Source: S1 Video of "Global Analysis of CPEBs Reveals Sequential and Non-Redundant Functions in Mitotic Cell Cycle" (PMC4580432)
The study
CPEB1 to CPEB4 are RNA-binding proteins that regulate the translation of mRNAs. The authors deplete each one separately in human HEK-293 cells, using shRNAs switched on by IPTG, and test what each does in the cell cycle.

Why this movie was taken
It is the control (CTRL) against which the four knock-down movies are compared. Cells were transfected with a plasmid encoding fluorescent histone H2B, which marks chromatin, and recorded live one day later. The methods and text describe a red label (mKate2-H2B, RFP-H2B), while the video caption says H2B-GFP; the frames are grey, so the colour is unsure. The paper does not say exactly what the control cells carry or whether they received IPTG. There is a single panel. Images were acquired every 10 min, according to the paper; the first and last frames show no clock or scale bar.

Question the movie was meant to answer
In control cells, how does the arrangement of the labelled chromatin change over time, if at all, and how long does each state last?

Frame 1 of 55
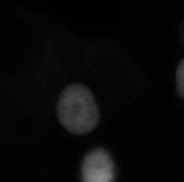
These HEK-293 cells carry fluorescent histone H2B, which is built into nucleosomes along with the cell's own histones, so the signal maps where the DNA is and how tightly it is packed. In a cycling human cell, chromatin stays decondensed inside the nuclear envelope through interphase. At mitosis, CDK1-cyclin B and condensins compact it into chromosomes, the envelope breaks down, spindle microtubules align the chromosomes on a metaphase plate, and sister chromatids separate once the spindle checkpoint is satisfied. CPEB proteins could affect this programme by controlling when mRNAs for cell-cycle regulators are translated. This control should supply the reference timing for each chromatin state, resolved to about 10 min.

The cells in view are in interphase. The one complete nucleus is a smooth-edged oval with chromatin spread almost evenly through it and no separate chromosomes, so its envelope is probably intact. The dimmer patch near its centre is probably a nucleolus, which contains little H2B. H2B alone cannot tell G1, S and G2 apart. The neighbour below is brighter, perhaps because it took up more plasmid, although it is blurred and cut off, as are the nuclei at the opposite edge, so their state is less certain.

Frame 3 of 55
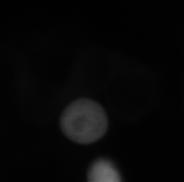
The complete nucleus stays in interphase but changes shape, from an oval to a nearly circular outline, mostly in the last interval (about 10 min). Its projected area hardly changes, so this looks like a change in the forces on the envelope rather than growth. Actin and microtubules normally stretch and flatten a nucleus, and a cell that loosens its adhesions and rounds up would let it relax. In other cultured cells such rounding occurs as they approach mitosis, so late G2 is possible, but a nucleus that simply turned or tilted could look the same.

The chromatin gives no sign of mitotic entry yet: H2B remains diffuse, with no threads or bright condensed masses, and the probable nucleolus, which normally disassembles around prophase, persists, now off-centre. The bright neighbour shifts in nearly the same direction and by a similar amount, so the common displacement is probably field drift rather than migration.

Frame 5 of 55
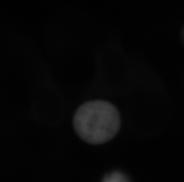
The complete nucleus remains in interphase for another 20 min or so. It keeps nearly the same size and a near-circular, smooth outline, so its envelope is probably still intact, and the rounding seen earlier has lasted rather than reversed at once. That makes a brief tilt less likely, but does not establish G2.

Inside, the probable nucleolus changes from a broad dim patch to a narrower, elongated one, and the surrounding H2B looks slightly more mottled. Chromatin may be rearranging around the nucleolus, or beginning the gradual compaction that precedes prophase. A small rotation or focus shift could do the same, and no threads or separate chromosomes have appeared, so I would not date mitotic entry from this.

The bright neighbour shares the sideways shift, consistent with drift, but it also moves away from this nucleus by roughly a quarter of a nuclear diameter. Drift alone cannot explain that, so one or both cells, or their nuclei, are probably moving.

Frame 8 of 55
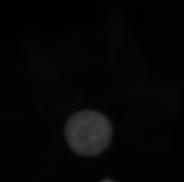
The complete nucleus stays in interphase for another 30 min or so, about 70 min from the start, with no sign that mitotic compaction has begun. Its outline remains round and smooth, its size changes little, and H2B is still spread throughout without becoming brighter, as it should if condensins were packing the DNA into less space.

The H2B-poor region, probably nucleolar, persists but keeps changing form: elongated at first, then more lobed, and now broad and faint. This back-and-forth weakens my earlier suggestion that its narrowing might precede prophase. Nucleoli can move and change shape in interphase, but slight rotation or a different focal plane would also alter the pattern. The rounded shape has now lasted about 50 min without condensation, so it is not a useful marker of imminent mitosis here.

The bright neighbour and this nucleus shift together, with little net change in spacing, so field drift explains most of this movement.

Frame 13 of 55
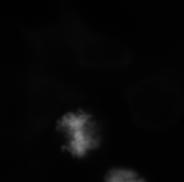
The cell enters mitosis abruptly. Its chromatin is still diffuse inside a smooth outline at about 100 min, but by 110 min it has become a clumpy, C-shaped mass of condensed chromosomes with no nuclear outline. Condensation, and probably envelope breakdown, therefore became evident within one 10-min interval, so any distinct prophase was brief or too subtle to see here. The probable nucleolus had become hard to discern just before, consistent with disassembly.

The C shape fits prometaphase, with chromosomes arranged around a space probably occupied by the forming spindle. Ten minutes later, H2B is brighter and concentrated in a central bar, with chromosomes still projecting to both sides. Kinetochore motors and microtubules are probably moving them toward the equator. This is an incomplete plate, so the checkpoint is probably still holding anaphase.

In retrospect, the cell was probably in G2 from the start, although nuclear rounding preceded condensation by some 80–90 min and remains a poor timer.

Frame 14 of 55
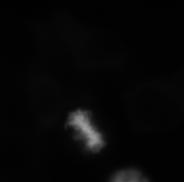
Most chromosomes have now congressed: the scattered prometaphase mass has gathered into one dense bar, the side view of a near-complete metaphase plate. The H2B signal that projected widely to both sides 10 min ago has largely been drawn in, and the bar is more continuous and slightly brighter. Kinetochore microtubules, helped by motors such as CENP-E and by chromokinesins, probably do this work. A dim patch on one flank and a wisp near one end could be chromosomes still arriving, or parts of the plate out of focus. Either way, the sisters have not separated, so the checkpoint may still be unsatisfied.

The bar's axis has also turned by about 20–25°, while the interphase neighbour mostly just shifts the same way, as drift would produce. The spindle has therefore probably rotated, perhaps through dynein pulling on astral microtubules at the cortex, although redistribution of chromosomes could contribute. Alignment has taken roughly 20–30 min from the first diffuse-to-condensed change.

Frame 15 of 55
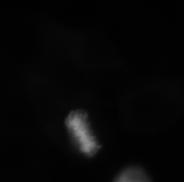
The cell holds its chromosomes at the equator, in what is now a more complete metaphase plate. The dim H2B patch that flanked the bar has disappeared from that side, and the outline there is more even, so chromosomes lagging behind have probably joined the plate, although a change of focus or tilt could also hide them. The plate keeps nearly the same length and thickness, with soft edges that chromosome arms perhaps fringe, and a small spur near one end may be an arm or a late chromosome.

No gap divides the bar, so anaphase has not begun at about 140 min, some 30–40 min after condensation started. An unsatisfied checkpoint, or the time APC/C needs to degrade securin and cyclin B, would both look like this.

The plate turns back by just under 10°, undoing part of the earlier turn, so the spindle is probably swinging about its final orientation rather than rotating steadily one way. In fly wing discs, spindle angles also vary widely through prometaphase and metaphase (PMC4958339). The plate also shifts opposite to the interphase neighbour, which drift cannot explain; the spindle or one of the cells is probably moving.

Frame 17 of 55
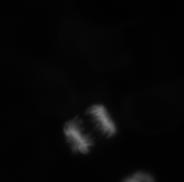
The cell enters anaphase: sister chromatids have separated into two sets facing each other across a dark gap. The plate is still undivided at about 150 min, so APC/C-Cdc20 probably triggered separation within the next 10 min, as securin and cyclin B loss released separase to cut cohesin. The checkpoint must therefore have been satisfied, and the spur seen on the plate left no obvious chromosome behind.

The sets lie roughly parallel, about two-thirds of the old plate length apart. The set farther from its former position has a smooth poleward edge and a frayed inner one, as expected if kinetochores lead and chromosome arms trail; the other is frayed on both sides, probably because it is tilted. Shortening kinetochore fibres and spindle elongation could both contribute. Each set is shorter and dimmer than the plate, consistent with halved DNA, and no clear bridge spans the gap.

For this control cell, visible condensation to anaphase took about 40–60 min, including at least 20 min with a near-complete plate.

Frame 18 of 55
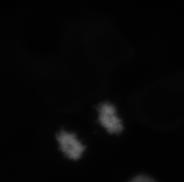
The daughter chromosome sets move farther apart and start to change from anaphase bars into compact telophase masses. The distance between their centres grows about 1.6-fold in 10 min, with both moving outward along nearly the same axis. Spindle elongation (anaphase B) probably drives much of this, through sliding of midzone microtubules and pulling on the poles, although chromosome-to-pole movement may also contribute and cytokinesis may help keep the sets apart. H2B cannot show the furrow.

Each set becomes roughly a tenth shorter while its bright core thickens by about a third, and the trailing arms have largely been drawn in. The brightest chromatin dims by about a tenth, but the overall outline does not grow, so this is a reshaping into a shorter, more even mass rather than nuclear expansion. Slight loosening could contribute: in human RPE1 cells chromosomes already gain volume in late anaphase, before the envelope is deposited (PMC11346515). Tilt or focus could also change the profile. A dim centre, clearer in one set, suggests a ring of chromosomes seen obliquely. The outlines remain ragged, so the envelope may be reforming but no smooth nucleus is evident.

The two sets carry almost equal H2B signal, and no chromatin bridge or lagging chromosome is resolved, so segregation looks clean here.

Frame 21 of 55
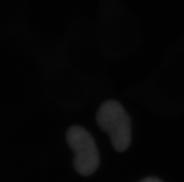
The two daughter cells rebuild interphase-type nuclei, and the decisive step is fast. By about 180 min, 10 min after the ragged telophase masses, both have smoother outlines and cover about 1.6 times the area. Their H2B is correspondingly dimmer, but the total in each is unchanged, so the chromatin has spread out rather than lost label. As CDK1 substrates are dephosphorylated, membrane and pores probably seal around the chromosomes, and nuclear import swells the nuclei while chromatin decondenses. The H2B-poor centres seen at 180 min support the earlier ring of chromosomes. They fade over the next 20 min, leaving even H2B and no distinct nucleoli.

Both nuclei end up elongated and indented. The indentation faces away from the sister in one, as if around a centrosome, but toward it in the other, so this does not explain both. After 180 min their centres come about 20% closer and one nucleus turns, probably as the daughters respread; any midbody is unlabelled.

From visible condensation to smooth daughter nuclei took roughly 60–80 min, including 10–30 min from anaphase onset. No micronucleus or bridge is visible.

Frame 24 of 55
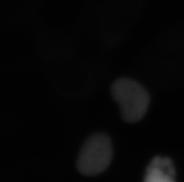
The daughter cells have probably entered early G1 and are moving apart as they respread. The distance between their nuclear centres grows about 1.6-fold over 30 min, with the largest step last, reversing the earlier approach. Field drift cannot widen this gap; cell migration or movement of the nuclei within the cells could, through adhesion and actomyosin traction. H2B cannot show whether a midbody still links them, so abscission remains undated.

Both nuclei relax from their narrow, bent shapes. One becomes a smooth oval; its sister fills in, then shows a shallow dent again facing its sibling, so the envelope still deforms, or the nucleus has turned. Projected area and H2B brightness change little, so the rapid postmitotic expansion and decondensation seem largely over. No distinct nucleoli have returned.

The bright neighbour, now more visible, has a notch and an H2B-poor hole. A nucleolus, lobed nucleus or overlapping nuclei could explain this; division or death cannot be judged from a cut-off view.

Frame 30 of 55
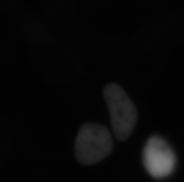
The daughter cells turn back toward each other while their nucleoli probably reassemble. The distance between their nuclear centres peaks at about 240 min, falls by nearly half over the next 30–40 min, then holds steady. The postmitotic separation was therefore not lasting, and adhesive contact, migration or a remaining midbody tether could explain the return.

Each nucleus deforms as they meet: one passes from round to triangular to a long wedge, while its sister broadens from a narrow oval. Their facing sides lie nearly parallel across a thin dark gap, as if the cells press against each other, although cytoskeletal pulling could do the same.

Small H2B-poor spots appear faintly in the wedge-forming nucleus at about 240–250 min and are clear in both by about 260 min. Resumed rRNA transcription would build such nucleoli in G1. Focus affects their contrast, but the nuclear edges were just as sharp at 220 min, when no such spots were visible, so sharper focus alone is unlikely to explain them. H2B is otherwise even, so interphase continues.

The bright neighbour, now fully in view, has a smooth oval outline with a dimmer cap at one end; a lobed nucleus or two overlapping nuclei remain possible.

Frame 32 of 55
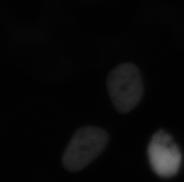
The daughter cells part again, and one does most of the moving. The distance between their nuclear centres grows about 1.7-fold in 20 min, faster in the second interval. The formerly wedge-shaped nucleus travels farthest while the bright neighbour barely shifts, so drift cannot explain this. Cell migration or nuclear movement within the cell could. A short, tight midbody tether now seems less likely, although a long, slack bridge would be invisible.

That nucleus first bends, then broadens into an oval tapering toward its sister, which lengthens roughly along the line between them. Release from crowding, pulling by the cytoskeleton or nuclear turning could each contribute. A central H2B-poor spot persists in it, and its sister's scattered spots give way to one broader patch, supporting nucleoli in continuing interphase; fusion is possible but unproven.

In the bright neighbour, the dimmer cap persists and a dark notch beside it is now clear, so lobing or overlap stays unresolved.

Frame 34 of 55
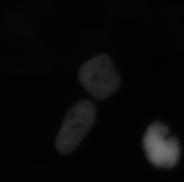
The daughter cells turn back toward each other, so the recent parting lasted no longer than the one before it. The distance between their nuclear centres falls by about a quarter in 20 min, more in the second interval. Both nuclei move relative to the bright neighbour, so this is not drift alone. Repeated approach and retreat suggests motile cells with changeable contacts, though a slack midbody bridge remains possible.

The lower nucleus becomes wedge-shaped while still well separated from its sister, then long and narrow as the gap almost closes. Nuclear contact therefore cannot explain the first change; cytoskeletal forces, contact between the unlabelled cytoplasms or turning could. Its sister becomes more compact and angular. H2B stays diffuse around persistent, probably nucleolar spots, so interphase continues.

The bright neighbour's notch opens into a deep cleft and its dim cap becomes less distinct, favouring one indented or lobed nucleus over overlapping nuclei, although rotation could expose an existing cleft.

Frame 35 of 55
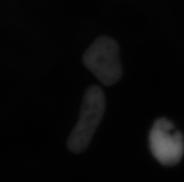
The daughter cells stop closing in and now travel together, with one apparently stretching as it follows. Relative to the bright neighbour, which mostly shows the field shift, the upper nucleus moves farthest, away from its sister, and the lower follows. Their centres separate by only about a tenth and the gap stays thin.

The lower nucleus becomes roughly a fifth longer, narrower and slightly bent. Its end nearest the sister advances while its far end lags, as expected if the cell is squeezed or pulled lengthwise. Adhesion between the daughters, a remaining midbody bridge or independent actomyosin-driven migration could each do this. The upper nucleus also lengthens and tapers, so both envelopes remain deformable. H2B stays diffuse around faint, probably nucleolar spots, consistent with interphase.

In the bright neighbour, the cleft narrows to a small dark notch and the dim cap returns, so my preference for one lobed nucleus over overlapping nuclei was too firm.

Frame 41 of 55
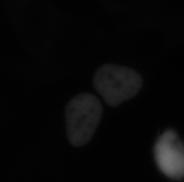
The lower daughter's nucleus stretches a little further, then abruptly springs back. At about 350 min it is at its thinnest, its tip alongside its sister. Ten minutes later it is about a quarter shorter and much wider, with similar projected area, so it has relaxed rather than grown. Most of the change comes from the end near its sister drawing back as the gap reopens, while the bright neighbour barely shifts. This supports my earlier idea that the nucleus was squeezed or pulled lengthwise. Release of a cell-cell adhesion or a trailing protrusion could free it; loss of a midbody bridge is possible but invisible here.

The daughters then approach again, with centre spacing falling by over a third from 360 to 390 min. The lower nucleus tapers toward its sister before the gap closes, then rounds into an oval; the upper bends, then becomes a blunt triangle. Diffuse H2B around probable nucleoli indicates continuing interphase, about four hours after anaphase.

The neighbour's cleft blurs and reappears, so its lobing remains unresolved.

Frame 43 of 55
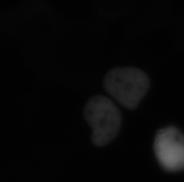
The daughter cells close up again, and the lower one does most of the approaching. The distance between their nuclear centres falls by about 15% in 20 min, more in the second interval. Both nuclei move toward the bright neighbour's side, the lower about twice as far, while the neighbour barely shifts sideways, so cell migration or nuclear movement is needed rather than drift.

As they meet, their facing sides become nearly parallel across a long, thin gap, consistent with the cells pressing together. In the last 10 min, though, the lower nucleus also develops a notch on its far, trailing side, where its sister cannot be pushing. Local actomyosin or microtubule force, perhaps around a centrosome, could dent the envelope; nuclear turning could also reveal an existing fold.

H2B stays dim and diffuse around persistent, probably nucleolar spots, with no fragmentation or condensation. The notch therefore looks like interphase deformation rather than apoptosis or mitotic entry, some 260 min after anaphase was first seen.

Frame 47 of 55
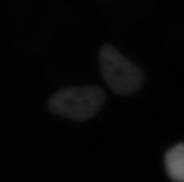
The daughter cells press together once more, then pull apart while staying close at one end. The distance between their nuclear centres falls by about a tenth in the first 10 min, then grows roughly 1.4-fold over the next 30. The lower nucleus travels farther, and the bright neighbour shifts the opposite way, so drift cannot account for this.

The long parallel gap shrinks to one narrow point of approach, with the nuclei splayed at an angle, so much of the spacing comes from elongation and turning. A surviving cell-cell contact could hold that point while each daughter migrates outward; a midbody bridge cannot be excluded.

The lower nucleus loses its notch within 10 min and rounds up, supporting a brief deformation, then lengthens with its outer end narrowing. The upper becomes a teardrop whose tip points away from its sister, so cytoskeletal pulling or squeezing is more likely than direct nuclear contact. Diffuse H2B and persistent, probably nucleolar spots indicate interphase, about five hours after anaphase.

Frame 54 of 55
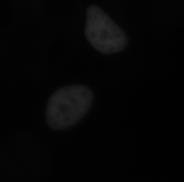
The daughter cells separate more widely than at any earlier time, so whatever held their near ends together has probably let go. The distance between their nuclear centres grows about 1.6-fold over 70 min, mostly in the first 20 and last 20 min. In between, the lower nucleus reaches toward its sister and the gap partly closes. A short midbody tether now looks unlikely, although a long, thin bridge would be unlabelled.

The upper nucleus is drawn into a narrow rod by 480 min, is longest, thinnest and slightly bent at 490 min, then shortens and recovers its teardrop form by 530 min. Its projected area falls only by about a tenth, so it is mainly deformed rather than shrinking. Much of the thinning happens while the gap widens, so its sister is not squeezing it; traction from the migrating cell or an unlabelled neighbour could. The lower nucleus tapers toward its sister, then relaxes into an oval in the last 10 min.

Diffuse H2B and persistent, probably nucleolar spots show continuing interphase, about six hours after anaphase. The bright neighbour leaves view within 10 min; its fate cannot be judged.

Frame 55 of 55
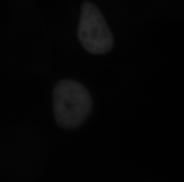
The daughter cells remain in interphase and stop separating: the distance between their nuclear centres falls slightly, by less than a tenth. The nuclei move sideways toward each other, the upper one farther, so uniform drift alone cannot explain it. The upper nucleus narrows along its teardrop axis while the lower turns or relaxes into a more upright, blunt oval, so cytoskeletal forces or nuclear turning are probably still reshaping both. H2B-poor spots, probably nucleoli, are clearer in the upper nucleus, though focus may contribute, and no condensation or fragmentation appears.

This control cell therefore spent at least 100 min in interphase, about 40–60 min from visible condensation to anaphase, and 10–30 min from anaphase onset to smooth daughter nuclei. Both daughters then stayed in interphase for about six hours, to the end. Segregation looked clean, but this is one division sampled every 10 min, and the movie ends before either daughter divides, so a full cycle length cannot be read.

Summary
H2B reports chromatin packing, which CDK1 and condensins increase at mitosis and which reverses once CDK1 substrates are dephosphorylated. One control cell passed through this cycle. It stayed in interphase, with diffuse chromatin, from 0 to 100 min, though its nucleus rounded by 20 min. By 110 min its chromosomes had condensed into a prometaphase mass, and by 130 min they had mostly congressed onto a plate, probably through kinetochore motors and microtubules. The plate held until at least 150 min. By 160 min the sisters had separated, implying checkpoint release and cohesin cleavage. The sets, with almost equal H2B, moved apart and became compact telophase masses at 170 min. Smooth, expanded nuclei appeared by 180 min, as envelopes probably resealed and chromatin decondensed. The daughters then stayed in interphase until 540 min, repeatedly approaching and parting while their nuclei deformed and recovered. Small H2B-poor spots, probably nucleoli, reappeared from about 240–260 min.

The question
Chromatin goes from diffuse to condensed, aligned, separated and diffuse again. At 10-min sampling:

- Interphase before mitosis: at least 100 min (frames 1–11)
- Condensation to anaphase: 40–60 min (between frames 11–12 and 16–17)
- Near-complete plate, within that: at least 20 min (frames 14–16)
- Anaphase onset to smooth nuclei: 10–30 min (between frames 16–17 and 18–19)
- Daughter interphase: at least 360 min (frames 19–55)

The movie answers clearly for the order of states, partly for durations. It shows one division, does not resolve prophase, and captures neither interphase in full. It cannot show how typical this cell is or any effect of CPEB depletion.

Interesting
1. The daughters repeatedly approach and part, and one stretched nucleus springs back within 10 min (about 350–360 min), losing over a quarter of its length with no change in projected area. Reversible adhesions and cytoskeletal tension could explain this. The movement is clear; the cause is a guess. Image membrane, actin and midbody markers, then block cadherin or myosin II or cut the contact with a laser.

2. The forming plate turns about 20–25° between 120 and 130 min, then swings back by just under 10° and holds to 150 min. The spindle may be orienting by cortical dynein pulling. I am moderately confident of rotation, since chromosome redistribution could contribute to the first turn. Image tubulin in three dimensions every minute, and deplete LGN or NuMA.

3. Distinct H2B-poor spots return about 80–100 min after anaphase is first seen, slightly earlier in one daughter than the other, then persist. Visible nucleoli may mature well after the nucleus reforms. Confidence is moderate: the nuclei were as sharp at 220 min, without spots, as later with them, but small nucleoli could be missed. Co-image fibrillarin or nucleophosmin in z-stacks, and inhibit RNA polymerase I after anaphase to test whether rRNA synthesis is needed.

